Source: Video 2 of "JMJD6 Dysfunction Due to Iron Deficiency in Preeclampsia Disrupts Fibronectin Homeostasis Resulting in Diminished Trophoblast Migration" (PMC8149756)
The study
The authors examine how fibronectin, an extracellular matrix protein, is processed in the human placenta in normal pregnancy and in preeclampsia, and the role of the oxygen- and iron-dependent enzyme JMJD6. Mesenchymal cells (pMSCs) from placentae are grown so that they deposit matrix, then lysed away, leaving a cell-free matrix.

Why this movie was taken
It is one of a set of scratch-wound assays. HTR-8/SVneo cells, a human extravillous trophoblast line, were grown to confluence on the pMSC-derived matrix and scratched with a pipette tip. By file order this is probably Supplementary Movie 1B, matrix from preeclamptic pMSCs, paired with a movie on matrix from term control pMSCs; no label in the frames confirms this, and other movies in the set use matrix from drug-treated pMSCs. Single panel, greyscale transmitted light, no fluorescent marker. One image every 15 min; printed clock from 0 to about 18.5 h. Scale bar 200 µm.

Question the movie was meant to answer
How do the trophoblast cells move into the scratched area on this matrix, and how fast?

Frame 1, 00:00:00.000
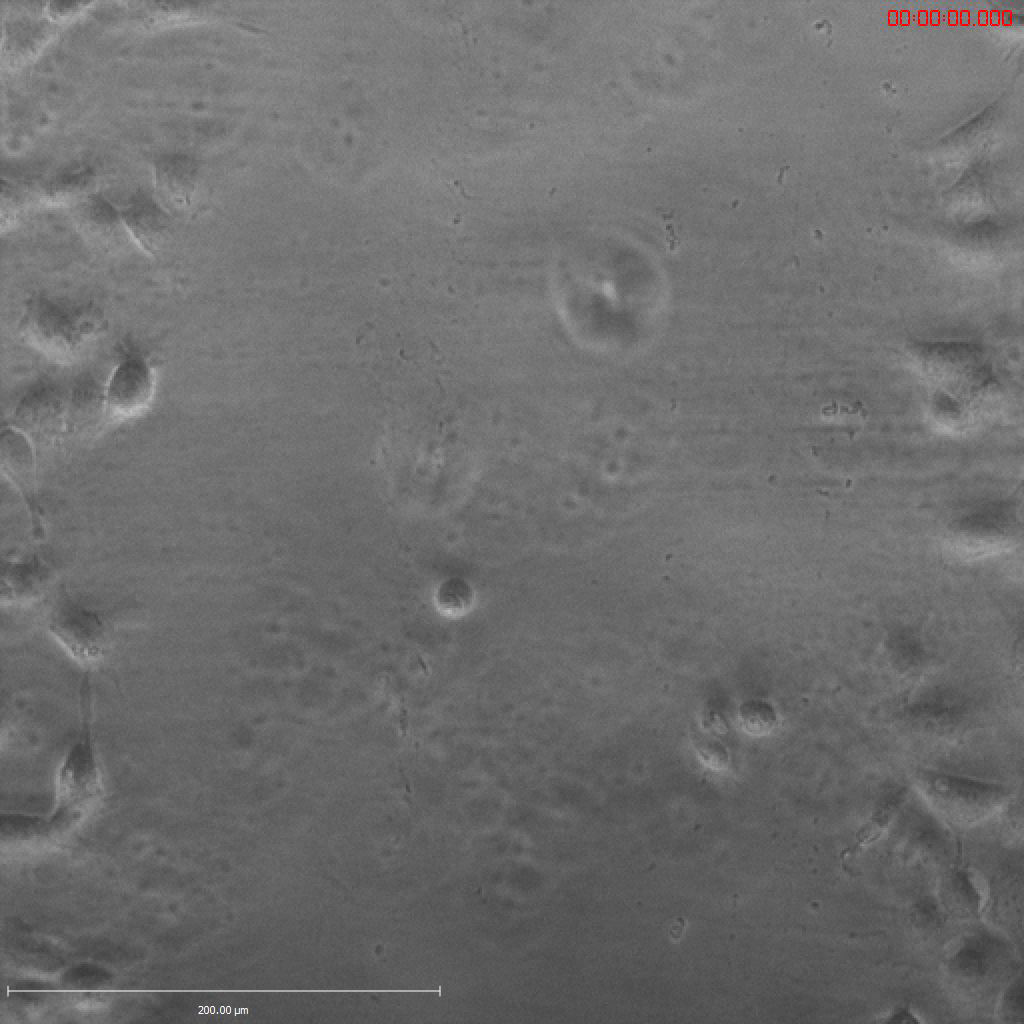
Extravillous trophoblasts are the placental cells that leave the villi and invade the maternal decidua and spiral arteries, an invasion that is typically shallow in preeclampsia. Here the HTR-8/SVneo line stands in for them, on matrix left by lysed placental mesenchymal cells. In other work, such cells bind fibronectin through integrins, notably α5β1, yet adding soluble fibronectin slowed HTR-8/SVneo migration (PMC9781454). Rac-driven actin pushes out a lamellipodium, new adhesions give traction, and myosin pulls the rear forward. Matrix composition and fibronectin processing could therefore alter both speed and persistence. The scratch frees one side of the marginal cells from their neighbours, and the assay asks how they use that space on this matrix, probably from preeclamptic tissue.

The cells have not yet begun an evident advance: two ragged, loosely packed margins face each other across roughly 350-400 µm of nearly cell-free ground. Many edge cells are compact or angular, some joined by thin strands, and few show a broad lamellipodium facing the gap; recent injury, incomplete spreading or rounding before division could each explain this. A lone round cell and a small cluster inside the gap are probably dislodged or poorly attached, and whether they are viable is unknown. The matrix fibres cannot be identified in unlabelled transmitted light, so how much matrix the pipette tip removed is also unknown.

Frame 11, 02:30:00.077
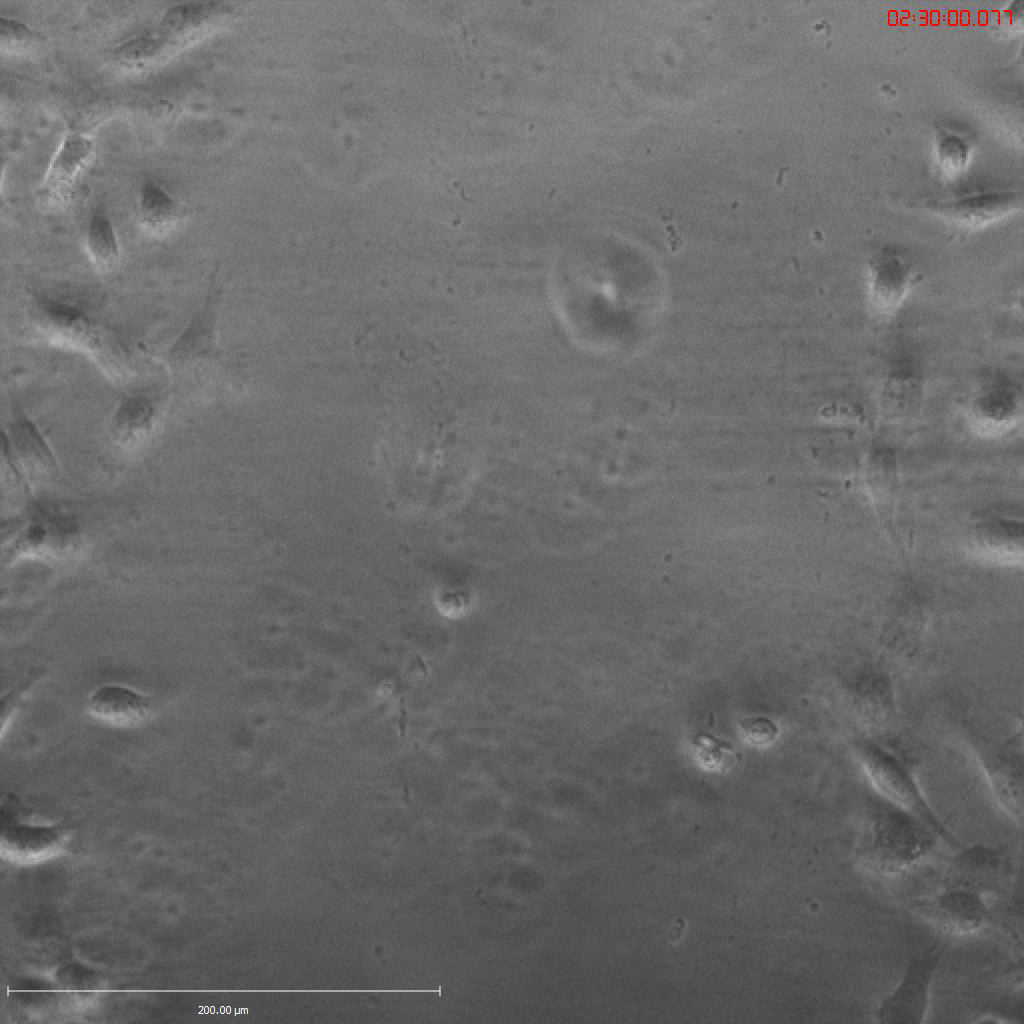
The trophoblasts are starting to enter the gap, but individually, and at least one marginal cell divides first. On one margin, a compact cell becomes a smooth sphere by 0:45, forms two touching daughters by 1:15, and the group flattens from about 1:45. This is mitosis: in other adherent cells, cortical myosin and weakened adhesions round the cell, then integrin adhesions re-form. By 2:30 a thin, widely spread cell from this group, probably a daughter, reaches about 40 µm beyond the original edge. At least this compact edge cell was therefore rounding for division.

Across the gap, spindle-shaped cells have moved in by roughly 20-30 µm in places, while others lie along the margin or shift position with little net gain. The cells can therefore grip this surface, but the advance is patchy and still loosely directed. The isolated round cells remain in place without spreading, so they contribute nothing to closure.

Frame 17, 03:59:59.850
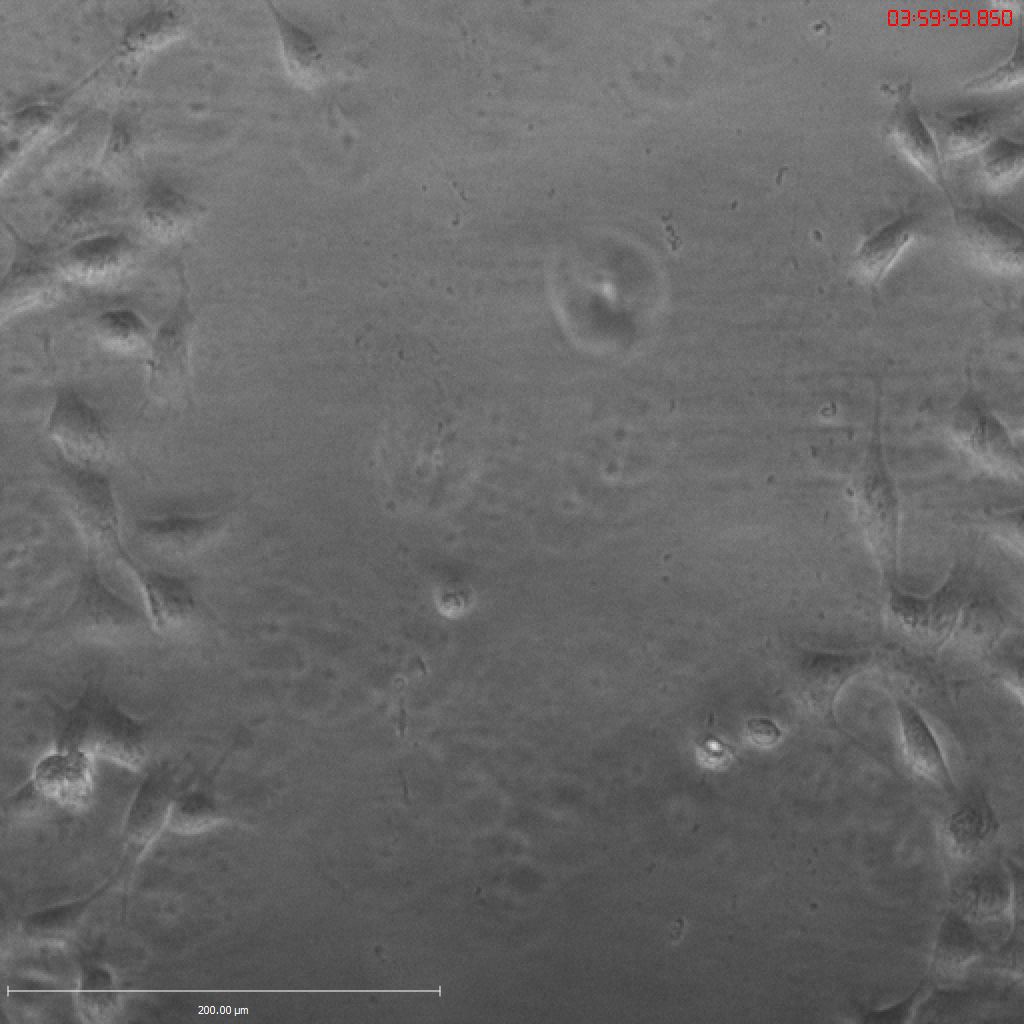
The trophoblasts are now advancing more clearly, still as loosely connected individuals, and division adds cells to the same margin. A compact cell near that edge flattens from 2:45, then draws out into a long spindle pointing obliquely into the gap by 3:30 without dividing, so compactness does not always precede mitosis. Parts of this margin gain roughly 40-60 µm, probably through new integrin adhesions and actin-driven protrusion. The earlier thin leader makes no clear net progress, so leadership is not persistent.

Behind the lower part of this front, two cells are spherical at 3:15. One has become two touching daughters by 3:30, and spread cells border the round cluster by 4:00. Closure therefore cannot be read as migration alone.

The opposite margin gains less: one cell pushes a thin process about 25 µm inward, while others elongate along the edge, where some still touch. Its isolated round neighbours remain unspread. High on the faster margin, a spread edge cell has left its place by 3:45 and a tailed cell stands about 25 µm farther into the gap, so the edge cell has probably pulled free and stepped inward.

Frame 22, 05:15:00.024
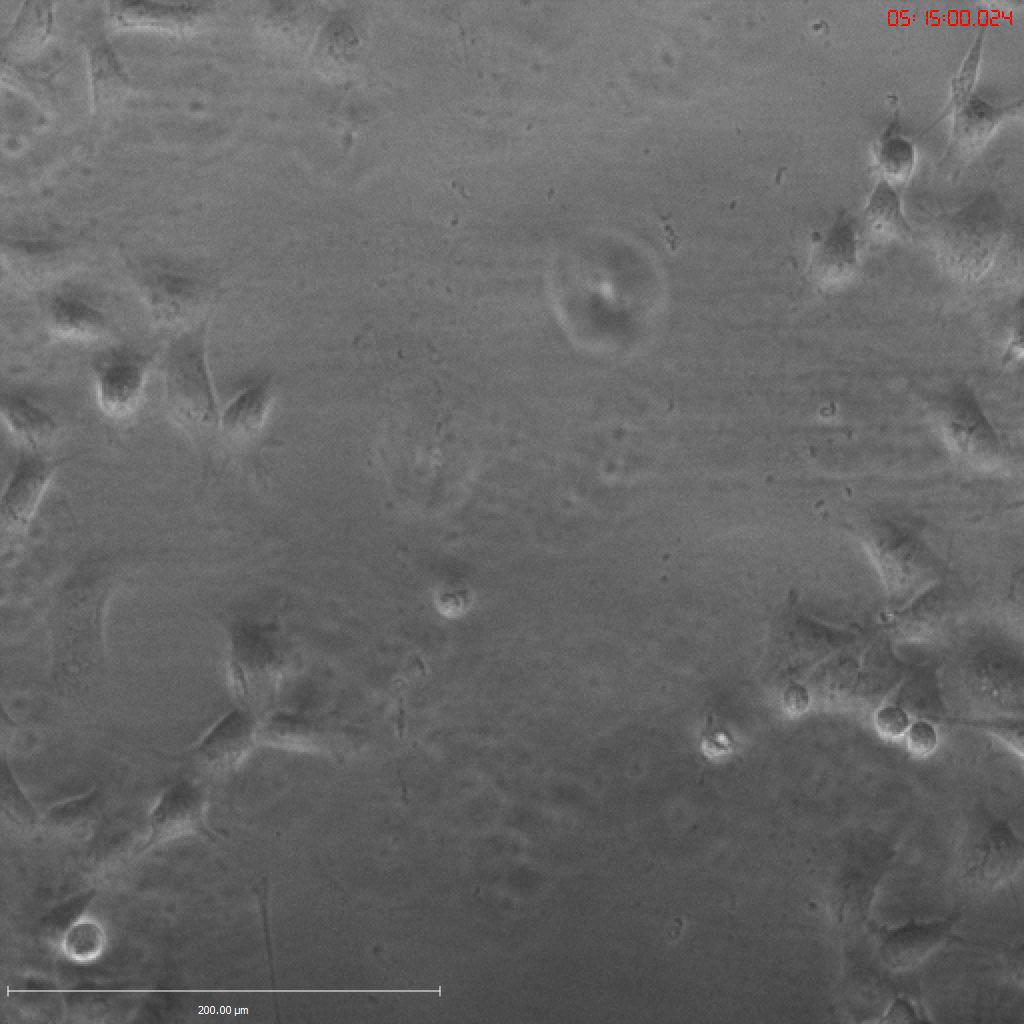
The trophoblasts are now leaving and rejoining one another as they advance, so the front becomes fingered. On the faster margin, one cell separates from the edge by 4:30 and compacts. By 5:00-5:15, cells arriving along the margin touch it, forming a short chain about 50 µm ahead of the former front. They vacate the edge above, which falls back: migration here redistributes cells as well as closing the gap. Transient contacts probably repolarise the cells, though contact guidance by matrix fibres could also steer them.

The opposite margin gains about 20 µm in places, but its long spindle withdraws. A cell there rounds from 4:30 and becomes two touching spheres by 5:15, so division now contributes on both sides. Round cells near each margin may also be entering mitosis.

One unspread round body shifts about 20 µm toward the margin once spread cells reach it, probably pulled by their traction rather than migrating. The isolated ones remain inert.

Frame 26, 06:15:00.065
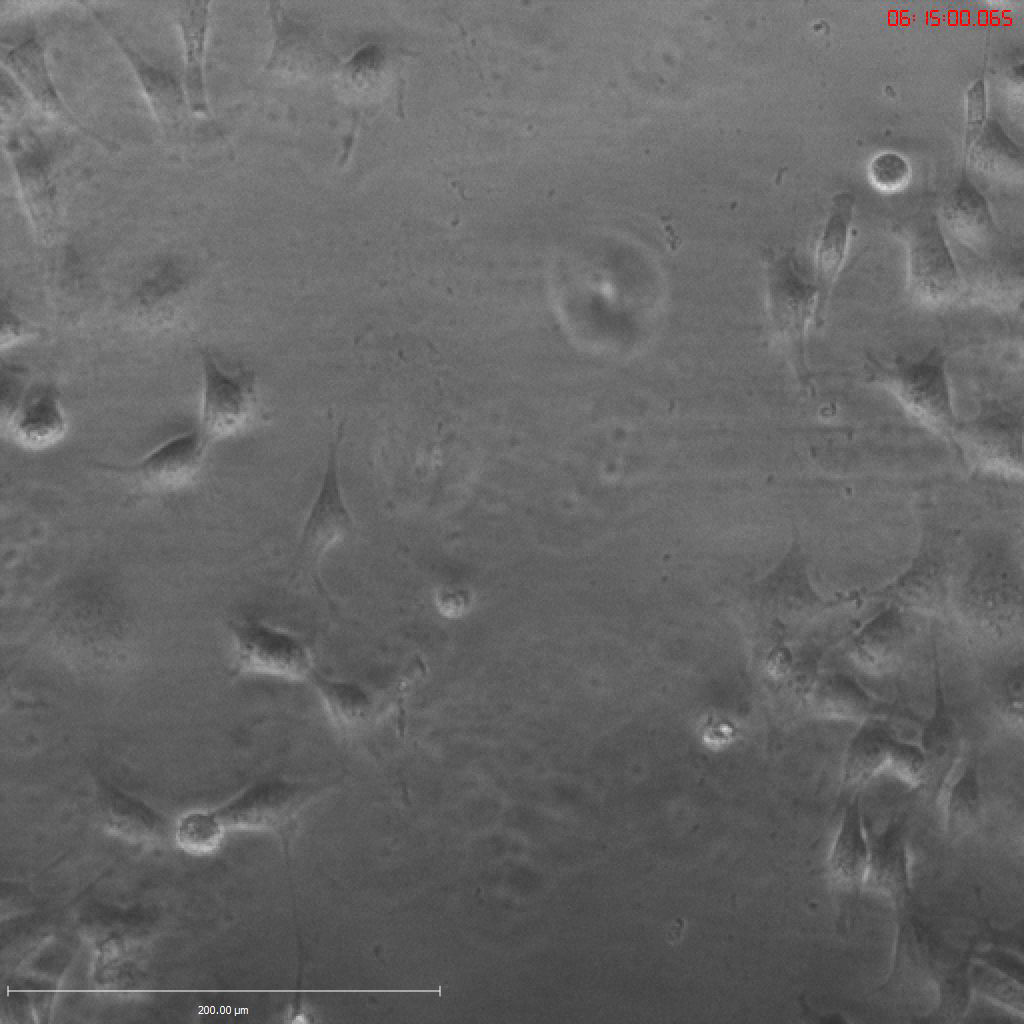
The trophoblasts keep trading neighbours as they migrate, so the chain at the faster margin breaks within an hour of forming. By 5:45 it has split into two groups, and cells switch partners instead of advancing as a sheet. Higher on that margin, one cell loses contact after 5:30 and travels about 45 µm by 6:15, obliquely, as much into the gap as along it, then stretches into a free spindle. It therefore needs no neighbour to grip this surface; contractile pulling probably helps it detach. A leading cell of the broken chain also moves in, and opposite it a small group advances by about 15-25 µm, so the closest distance between the fronts falls from roughly 200 to 160 µm despite the rearrangement.

The paired spheres on that opposite margin separate by 5:30 and spread by 5:45, confirming division and showing that daughters re-adhere quickly. The round cell near the other edge also re-spreads, though daughters are not resolved. New spheres appear on both sides, probably in mitosis and briefly lost to migration.

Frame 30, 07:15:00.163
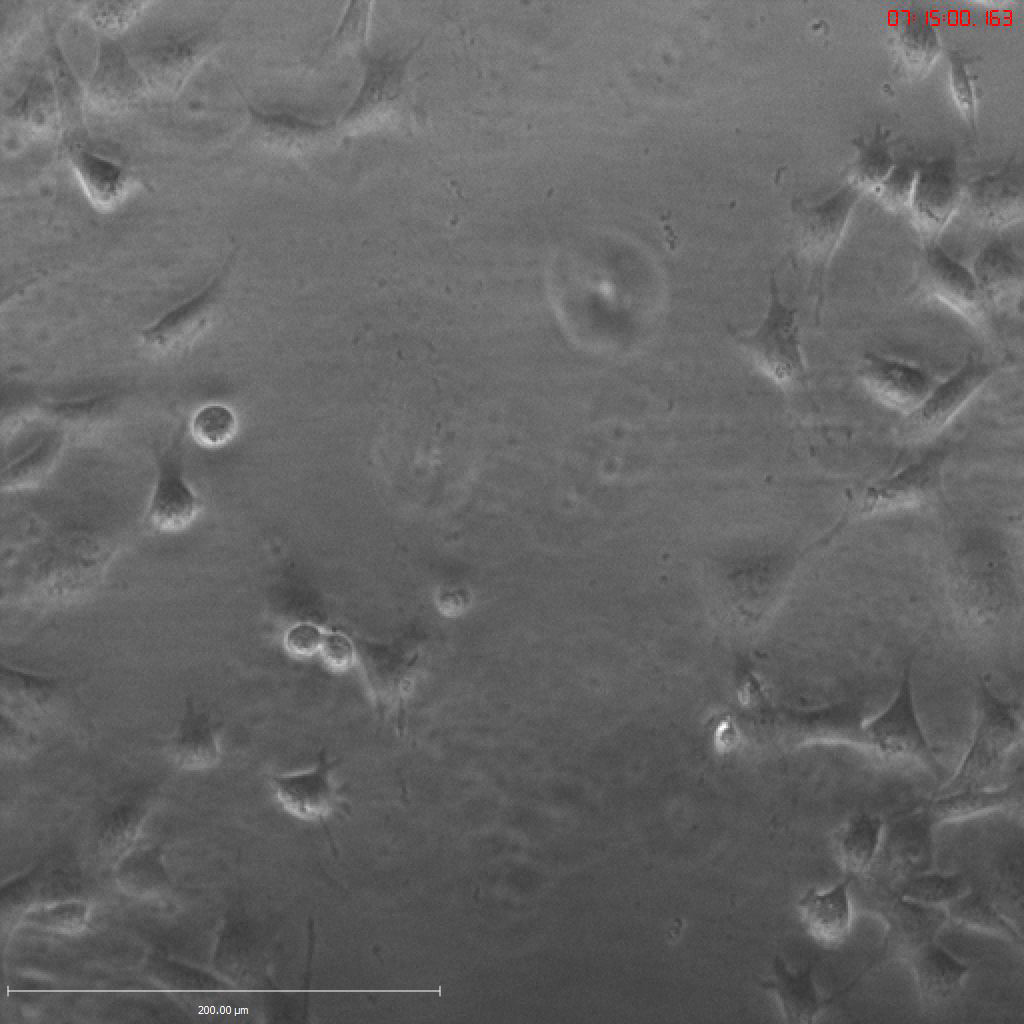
The trophoblasts are dividing at the front while making little net advance, and both spheres suspected of mitosis last time prove to be dividing. The one on the faster margin has become two blebbing daughters by 6:30 and flattens among its neighbours by 6:45; the one opposite divides by 6:45, and its daughters spread again by 7:15. In the leading group, a triangular cell draws in by 6:45, is spherical at 7:00 and forms two touching daughters by 7:15. Its timing shows how quickly a migrating cell can surrender its adhesions to divide. A cell above it rounds too, and the thin strand to its partner is gone by 7:15; loss of tension or adhesion probably broke it.

The free spindle turns back to this group and flattens beside it, so its solitary migration was brief. Opposite, some cells gain about 15-25 µm, and one extends to the inert round body. The leading tip of the faster margin barely moves, probably because division and partner-swapping interrupt sustained polarity, although matrix effects cannot be excluded.

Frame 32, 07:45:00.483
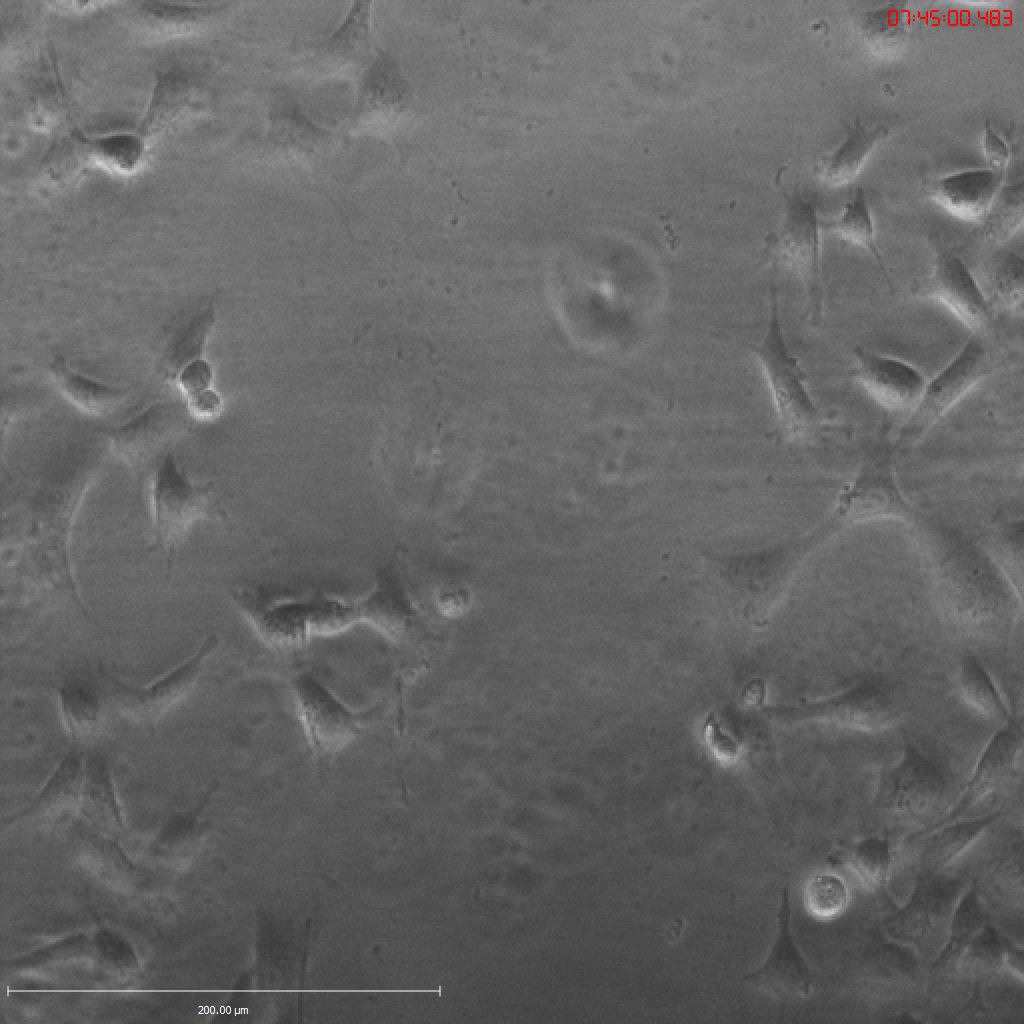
The trophoblasts are finishing one round of division and starting another, so the front gains cells but little ground. The round cell suspected last time is confirmed as mitotic: it forms two touching daughters by 7:30, which are still rounded at 7:45. The leading group's daughters re-adhere one after the other. One is flattening at 7:30 while its sister is still spherical, and by 7:45 both are spread, in contact with each other and with the thin cell ahead. Sisters evidently need not rebuild adhesions in step.

A neighbouring cell narrows to a teardrop, moves about 35 µm toward this group, then re-spreads beside it. Its path runs mainly along the gap, again favouring regrouping over closure.

Opposite, a compact cell becomes spherical by 7:45, probably entering mitosis, while the upper cluster loosens. Below it, cells joined by taut, concave edges suggest contractile tension shared through contacts. The body called inert has become crescent-shaped; spreading, or deformation by the adjoining cell, could explain this. The closest distance between fronts hardly changes.

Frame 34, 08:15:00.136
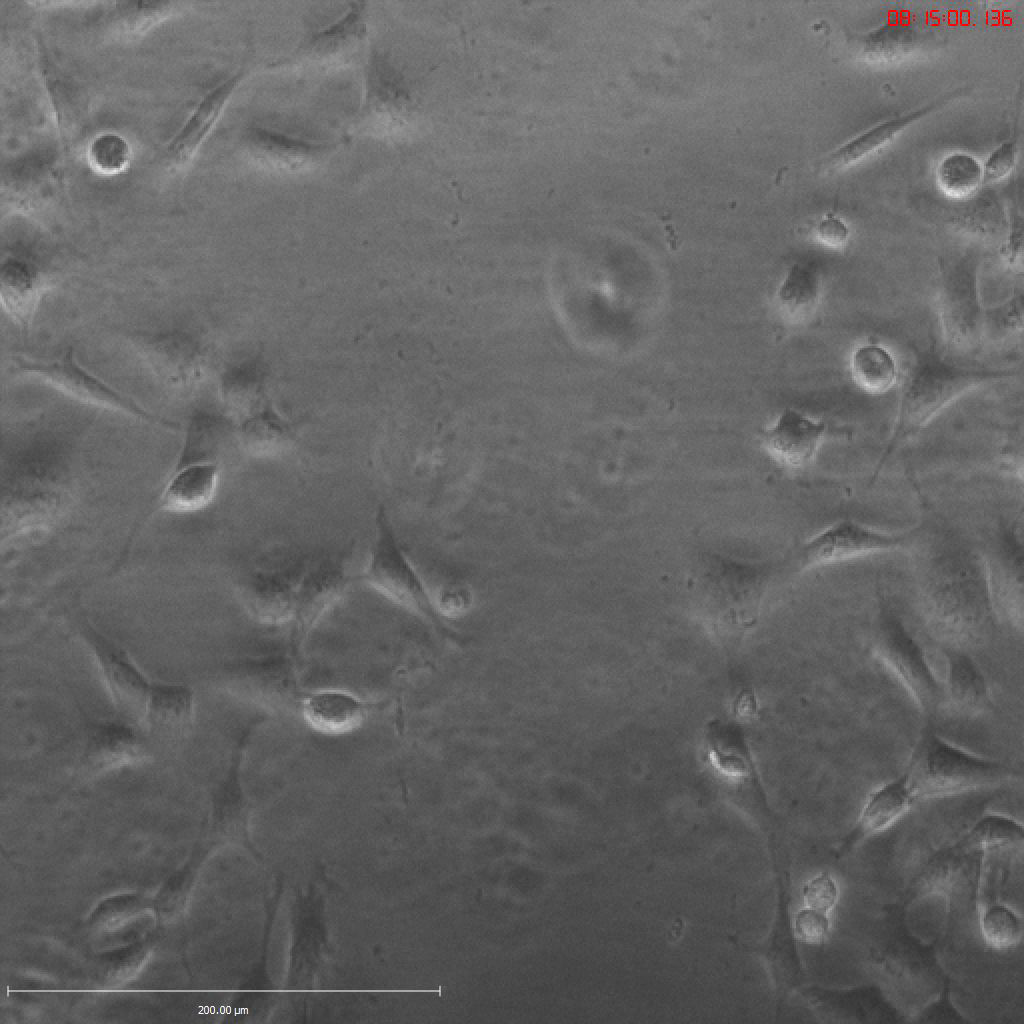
Mitosis is again taking trophoblasts temporarily out of migration, while contractile pulling rearranges those still spread. On the slower margin, the suspected mitotic sphere is still single at 8:00 but two touching daughters by 8:15. Two compact cells higher up become spherical, as does one behind the opposite upper edge, probably all entering mitosis. A smaller cell that rounds by 8:00 is less certain: it may have merely lost adhesion.

The concave-edged network loses its upper connection by 8:15, and its central cell shifts about 20 µm and stretches sideways, supporting tension across those contacts. Nearby, a spindle withdraws its long process and compacts.

On the faster margin, the remaining daughters flatten by 8:15, about 25 µm nearer the gap centre. The leading cell extends a process past the isolated round body, but its partner compacts. The crescent-shaped body keeps its form after one neighbour retracts, so that cell alone was not bending it; another elongated cell still adjoins it.

